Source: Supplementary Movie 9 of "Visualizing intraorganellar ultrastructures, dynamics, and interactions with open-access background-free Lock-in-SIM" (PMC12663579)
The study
The authors develop Lock-in-SIM, a way of computing super-resolution images from standard nine-image 2D-SIM data that is designed to separate in-focus signal from out-of-focus background. They test it on fixed and living cells, with various organelles and cytoskeletal structures labelled.

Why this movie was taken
It is part of the live-cell tests. Living, untreated U2OS (human osteosarcoma) cells carry microtubules labelled with Tubulin-Atto 488, shown in grey: brighter means more labelled tubulin. Images are single 2D planes. On-screen labels name the reconstruction: Wiener-SIM (the standard method) in the first frame, Lock-in-SIM in the last. How the display passes from one to the other is not stated. The printed clock reads 0.00 s in the first frame and 102.66 s in the last; the text describes a recording of about 7 min, so the movie may show only part of it. Scale bar 2 µm.

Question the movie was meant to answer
What do microtubules in different regions of a living cell do over time, and how do they appear under each reconstruction?

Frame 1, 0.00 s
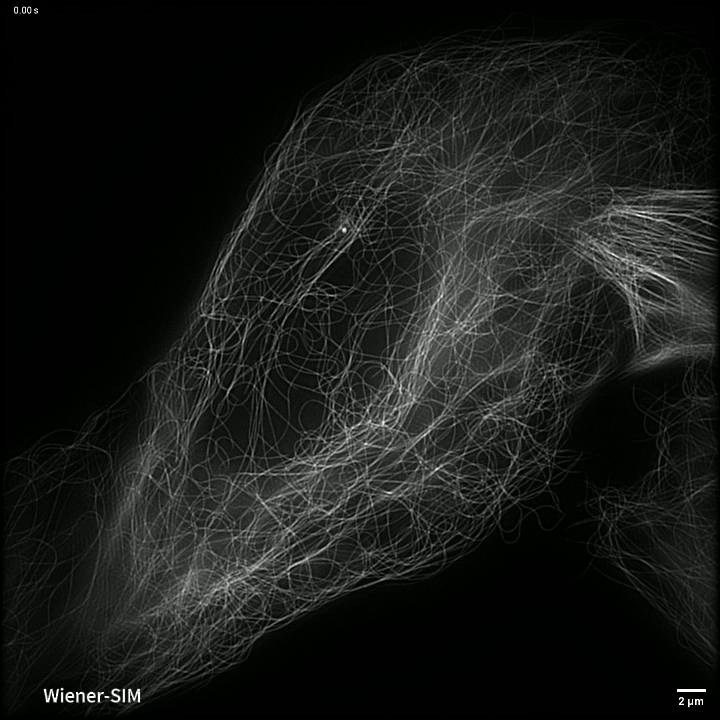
These U2OS cells are in interphase, each filled with microtubules, hollow polymers of α/β-tubulin that organise the cytoplasm and serve as tracks for kinesin and dynein. In cells generally, plus ends alternate between growth and rapid shrinkage as their GTP-tubulin cap is kept or lost, while motors and actin flow slide and bend the lattice. The movie will probe whether these behaviours differ between regions of a living, untreated cell, and whether reconstruction can separate filaments in the focal plane from those above it.

At this moment the network is intact and extensive, with no mitotic spindle in view. Along the large cell's long axis, microtubules gather into roughly parallel tracts. Between the tracts and near the lower margin they loop and curl, suggesting that they are bent by motors or confined at the edge. Much straighter, brighter arrays fan out at the right, probably in an adjoining cell or an overlapping process, and another cell lies below them. Sparse pockets may be occupied by organelles. One bright spot among converging filaments could be a centrosome, though a tubulin aggregate would look similar. The haze behind the dense tracts is probably out-of-focus microtubules in thicker cytoplasm. A single frame cannot reveal growth, shrinkage or sliding.

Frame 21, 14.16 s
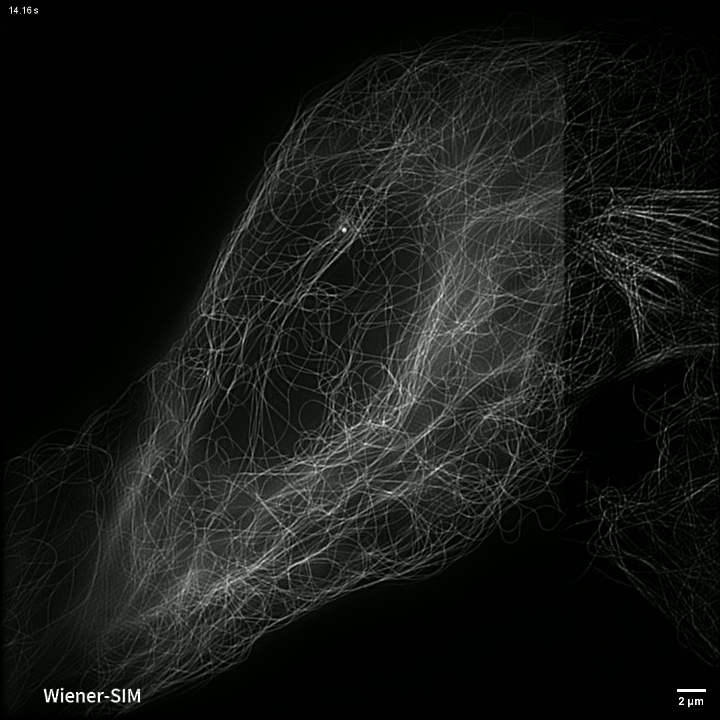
Most of the microtubule network holds its architecture over these 14 s: the long tracts, the curled filaments near the lower margin and the bright focus all keep their positions. A few thin microtubules do move. In the meshwork between the bright focus and the nearest free edge, one swings sideways by about 0.3 µm while filaments beside it hardly shift, and another in the flat margin beyond the cell's tapering end drifts by a similar amount. Because neighbours stay put, this is local bending or sliding rather than a shift of the whole cell, probably driven by motors. Plus ends can grow at about 14 µm/min in another human line (PMC8606533), so individual tips could have advanced about 3 µm, but I cannot follow any through this dense mesh.

The dimming on the right is not depolymerisation: it advances behind a straight boundary that ignores cell borders, so the display is switching reconstruction, presumably to Lock-in-SIM. The same filaments remain behind it, without most of the haze, which supports reading that haze as out-of-focus tubulin signal. The straight arrays now separate into distinct filaments or thin bundles, and the blurred band beneath them into fine strands. Their beaded look may come from crossings or processing, so it is not evidence of severing.

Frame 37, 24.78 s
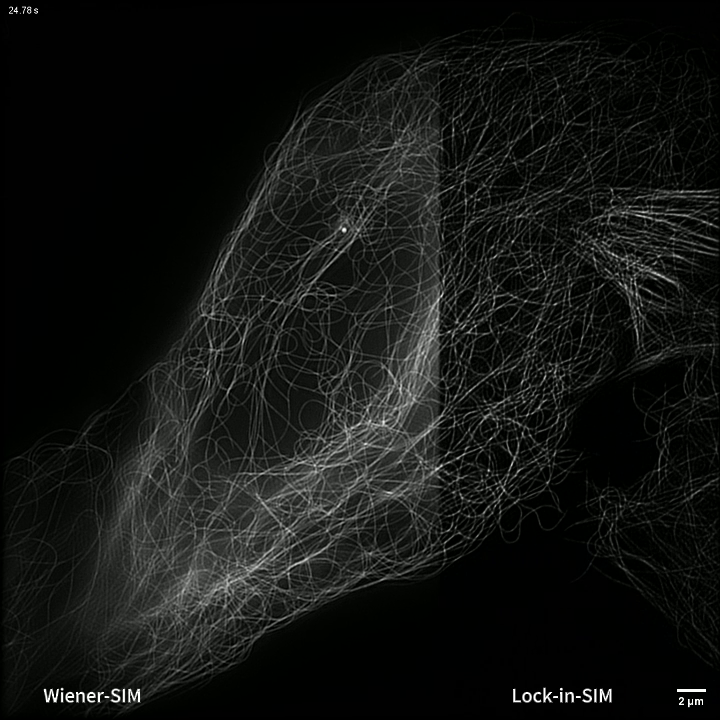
The microtubules again keep their overall arrangement over these 10.6 s. The straight arrays stay put and the loops at the lower margin neither straighten nor tighten, so any bending forces there seem to be balanced or acting slowly. The thin microtubule in the flat margin keeps moving, by another 0.2 µm, while the one near the free edge stops and begins to swing back. Such reversals suit a filament that is pushed or pulled and then released: in LLC-PK1 cells dynein bends microtubules against temporary pinning points, whose release lets the bends relax (PMC4790857). Whether dynein acts here is not shown. With the clock advancing 3.54 s per step I cannot follow an end through the mesh.

The Lock-in-SIM label confirms that the display is switching reconstruction. As it crosses the thick cytoplasm, the hazy band resolves into crossing, mostly separate filaments, so part of its apparent density came from tubulin outside the focal plane rather than from tight bundling.

The haze also outlines a darker oval, roughly 20 µm long, crossed by thin, curled microtubules. This is probably the nucleus, which excludes tubulin, with a shallow layer of filaments beneath or over it. That would explain this large sparse region better than small organelles, and the bright focus beside it fits a centrosome, though neither is labelled.

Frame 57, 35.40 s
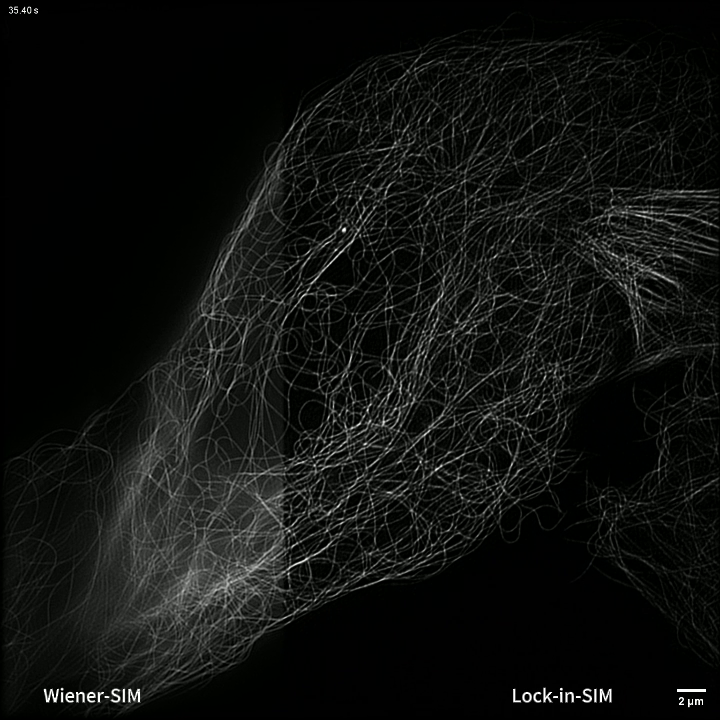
The curled microtubules crossing the presumed nuclear region hold their shape over these 10.6 s, including a nearly closed loop about 2 µm across. Purified microtubules are stiff, with persistence lengths of millimetres, yet bend over microns inside cells (PMC4790857), so such tight curves probably need motors, crosslinkers or confinement to bend and hold them. Elsewhere bending is less fixed: the microtubule near the free edge swings back by about 0.2 µm, and one in the thinly filled cytoplasm beyond the straight arrays, on the side away from the gap, also changes course. The straight arrays beside it do not move, so some regions hold their filaments more firmly than others. I see no loss of filaments, and tip turnover remains untraceable in this mesh.

As Lock-in-SIM reaches the presumed nuclear region, the filaments over the oval survive while the surrounding haze goes, and the oval's outline becomes less distinct. Those filaments therefore lie in or near the focal plane, while the oval was outlined largely by tubulin signal from another depth. This favours a thin layer between nucleus and coverslip, with the nucleus displacing thicker cytoplasm above it.

The bright focus also survives, so it is in or near this plane. However, the neighbouring bundle runs past it and no clear aster radiates from it, which makes my centrosome reading less secure; a tubulin aggregate remains plausible.

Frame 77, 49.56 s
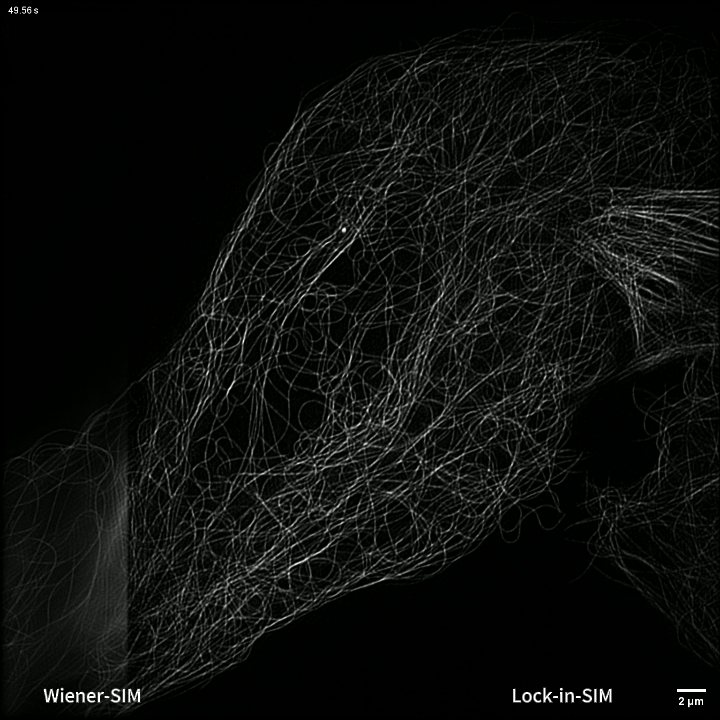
The microtubules again keep their layout over these 14 s: the bright focus, the loop over the presumed nuclear region and the curls at the lower margin all stay in place. A few thin filaments keep bending. The one near the free edge turns again and moves about 0.2 µm the other way, and those beyond the straight arrays continue to change course, so the forces on them fluctuate rather than pull steadily in one direction. A depolymerising microtubule in mammalian cells can lose several micrometres in this time, so wholesale loss should have left gaps. I see none, though individual tips could still be turning over unseen in the mesh.

Lock-in-SIM now covers most of the cell's tapering end, where haze was strong, though less so than in the band beside the presumed nucleus. The part of the diffuse stripe already converted gives way to fine, crossing filaments rather than one bright bundle, so much of its brightness probably came from microtubules at another depth. In-focus filaments are no denser there than in neighbouring cytoplasm; haze thus tracked cell thickness more than local polymer.

Beyond the stripe, sparse, broadly curved microtubules were separable even in Wiener-SIM, as expected for a thin, flat margin. Whether it belongs to this cell or a neighbour is unclear.

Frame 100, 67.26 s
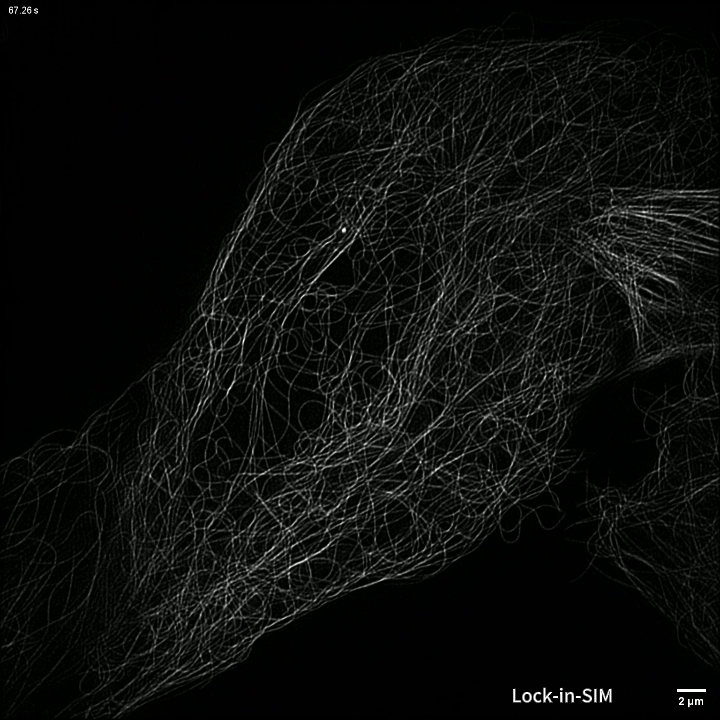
Most microtubules hold their layout for another 18 s. The bright focus, the curls at the lower margin and the loop over the presumed nuclear region have stayed in place since the start, so for over a minute filament bodies there barely move. The thin filaments near the free edge and beyond the straight arrays still bend by tenths of a micrometre, and two near the free edge move independently: one drifts on while the other, in a clear pocket about 2 µm away, reverses. Independent motion within one patch of cytoplasm excludes a drift of focus or of the cell as the cause. Tip turnover remains unresolved.

Lock-in-SIM now covers the whole field. In the flat margin, the same long, gently curved microtubules survive, including those that turn back near the upper border, so they lie in focus. Beside them, the outer part of the hazy stripe becomes a dim strip with few clear filaments, which refines my last note: in-focus polymer is sparser there than in the neighbouring cytoplasm. Its faint, evenly spaced lines may be processing residue.

Microtubules on the sparse side run along this strip and few clearly cross it, so it is probably a border between two cells, with thicker cytoplasm above the focal plane. A fold in one cell is also possible, since no membrane is labelled.

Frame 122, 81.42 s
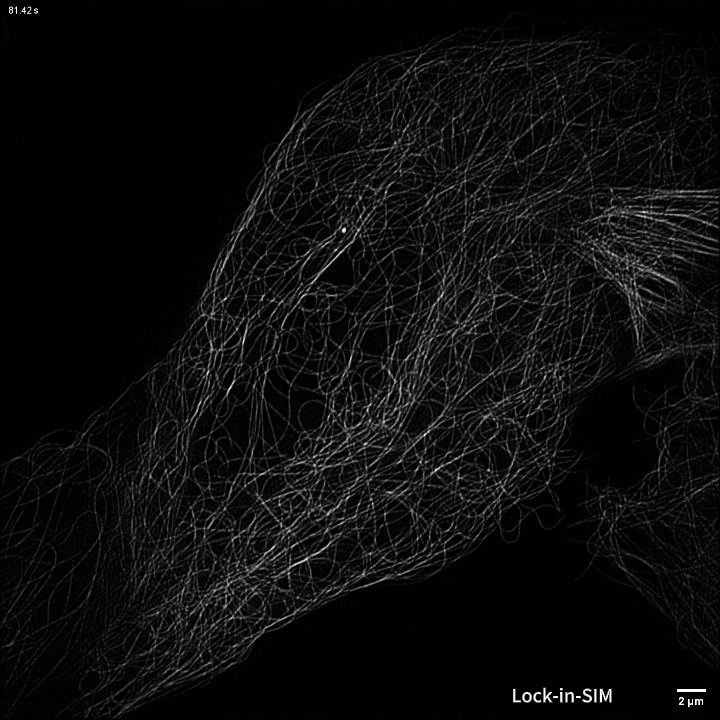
With the whole field under Lock-in-SIM, these 14 s are the first interval I can compare without a switch in reconstruction. The straight arrays, the curled filaments over the presumed nucleus and the dense tracts all keep their paths, so the earlier stability was not produced by the change of display. The local movements are not either: the filament near the free edge drifts another 0.2 µm, and in the flat margin the upper part of a thin microtubule, which had joined the border bundle, has come away from it by the end of the interval. Thin, sparsely connected filaments seem freer to bend than bundled ones.

A few filament ends can now be followed individually. Where the cells face the cell-free gap, hooked and short protruding microtubules keep their shape and their reach to within about 0.3 µm, although a plus end growing at a typical 10 µm/min would have advanced about 2 µm. Those ends are probably paused, as often happens near cell edges, or the filaments simply leave the focal plane there. Stabilisation by the label is another possibility: docetaxel-based dye probes for tubulin have been used in U2OS cells (PMC7843436), but this one's chemistry is not given. Inside the mesh, turnover of individual tips remains untraceable.

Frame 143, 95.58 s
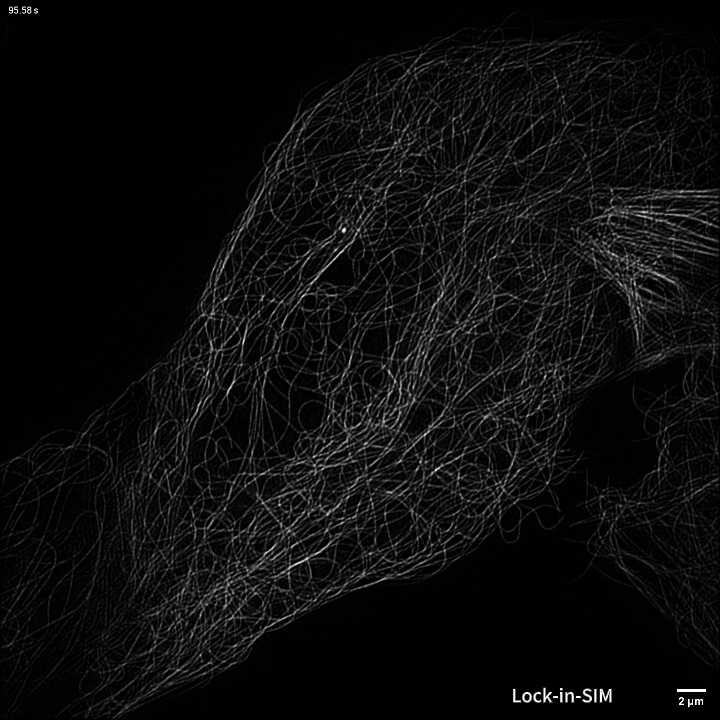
Most microtubules persist through another 14 s. The straight arrays, the dense tracts and curls, the bright focus and the hooked filaments facing the cell-free gap all keep their paths, so over about 95 s these lattices have neither been dragged nor lost at this scale. With rigid filaments crossing and probably crosslinked in a dense mesh, sideways motion may be resisted even if motors are pulling.

The thinly filled regions are less fixed. In the flat margin the microtubule that came away from the border bundle sits about 0.1 µm farther over, while the broad arc it crosses stays in place. Near the free edge the drifting filament moves on by about 0.1 µm, and thin filaments beyond the straight arrays again change course. Sparse neighbours would leave such filaments freer to bend or slide. A focus change is an unlikely cause, because filaments next to the moving ones keep both course and contrast, so I now read this as a real regional difference in how firmly microtubules are held. What moves them is not shown; motors, or organelles travelling along them, are both possible.

The unchanged hooks beside the gap still fit paused ends, but cannot distinguish pausing from stabilisation by the label.

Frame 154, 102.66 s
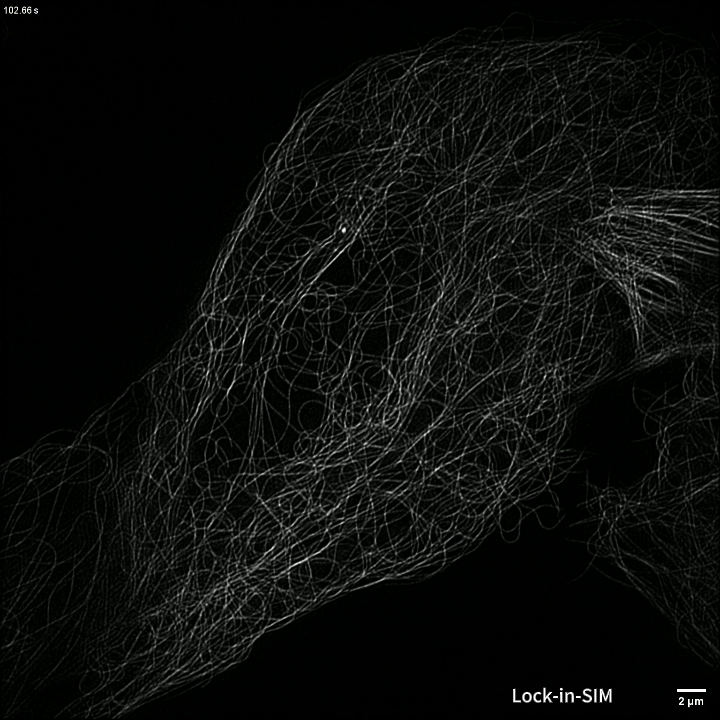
The microtubules keep their layout through these last 7 s, with no clear sliding, buckling or loss in the dense cytoplasm. The straight arrays, the filaments weaving past them and the hooks facing the cell-free gap all follow the same paths. A plus end growing at a typical 10 µm/min would add about 1.2 µm, enough to see at an isolated tip, yet the protruding ends show no clear advance or retreat. That fits paused or stabilised ends, though filaments leaving the focal plane remain an alternative.

In the flat margin, the short free piece of the microtubule that had left the border bundle, under 1 µm long, fades to about half its brightness while the arc beside it does not. It may be shortening or tilting out of focus; a piece this short cannot tell the two apart.

Over 103 s, then, this movie shows a persistent interphase scaffold in which a few thin filaments bend by a few tenths of a micrometre. Over the last half-minute, wherever filaments are sparse enough to leave bare background, I find no stretch of about 1 µm or more appearing or vanishing, so end turnover is unusually quiet for untreated cells. It does not show that dynamic instability has stopped, because ends within the mesh cannot be traced.

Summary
Microtubules in these interphase U2OS cells form a crossing scaffold that organises the cytoplasm and carries motors. In cells generally, their plus ends grow and shrink while motors and actin flow bend the lattice. In this movie, long tracts, curled filaments and straight arrays held their courses from 0.00 to 102.66 s, with no wholesale loss, sliding or buckling in dense cytoplasm. A minority of thin microtubules did move from the first seconds onward: near the large cell's free edge, in the thin cytoplasm beyond the straight arrays and in the flat margin, they swung sideways by about 0.1-0.6 µm, sometimes reversing, while filaments beside them stayed still. That makes drift or focus change an unlikely cause. Exposed hooks facing the cell-free gap showed no clear advance or retreat. The display switched reconstruction behind a moving boundary, covering the field by 67.26 s. Haze disappeared while the main filaments remained, so much of it was probably tubulin signal from other depths, especially in thick cytoplasm. Crossings, and probably crosslinkers, may hold most filaments in place. Tip turnover inside the mesh could not be traced, so dynamic instability may have continued there.

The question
The movie answers this in good part. Regional architecture is clear: tracts and curls in the main cell, straight arrays beside it, and sparse, broad curves in the flat margin. Regions also differ in motion: the straight arrays and the filaments over the presumed nucleus are the most fixed, and thin filaments in the three regions above the most mobile. This holds at 67.26-102.66 s, all under Lock-in-SIM, and similar swings appear earlier under Wiener-SIM. Regional differences in end growth or shrinkage remain unproven: over the last half-minute no stretch of about 1 µm or more visibly appeared or vanished where background is bare. The reconstruction contrast is clear at 24.78 and 49.56 s: Wiener-SIM retains haze over thick cytoplasm, whereas Lock-in-SIM leaves separate filaments. Both show similar filaments in the thin margin. Without an independent reference, the movie cannot establish that every faint or beaded strand is accurate.

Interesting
First, some microtubules swing and reverse while a loop about 2 µm across over the presumed nucleus persists throughout. Both observations are fairly certain; the cause is a guess. In LLC-PK1 cells dynein bends microtubules against temporary pinning points, and release lets them relax (PMC4790857), which could explain the swings; lasting pins, crosslinkers or confinement could hold the loop. Dynein or kinesin-1 inhibition would test the motors, and a DNA label with z-stacks the loop's position.

Second, the bright focus persists without a clear aster. It could be a centrosome anchoring few microtubules, with others nucleated elsewhere, or a tubulin aggregate. My confidence in either is low. Pericentrin or centrin labelling would identify it, and nocodazole washout would show where microtubules regrow.

Third, the hooked ends beside the gap stay put, and visible turnover is scarce elsewhere, suggesting paused or stabilised tips. I am fairly sure they did not move, but unsure why; exit from focus or label-induced stabilisation could explain it, since docetaxel-based tubulin probes have been used in U2OS cells (PMC7843436) and this probe's chemistry is not given. EB3 imaging with faster z-stacks, alongside cells expressing low-level fluorescent tubulin without the probe, would separate these possibilities.

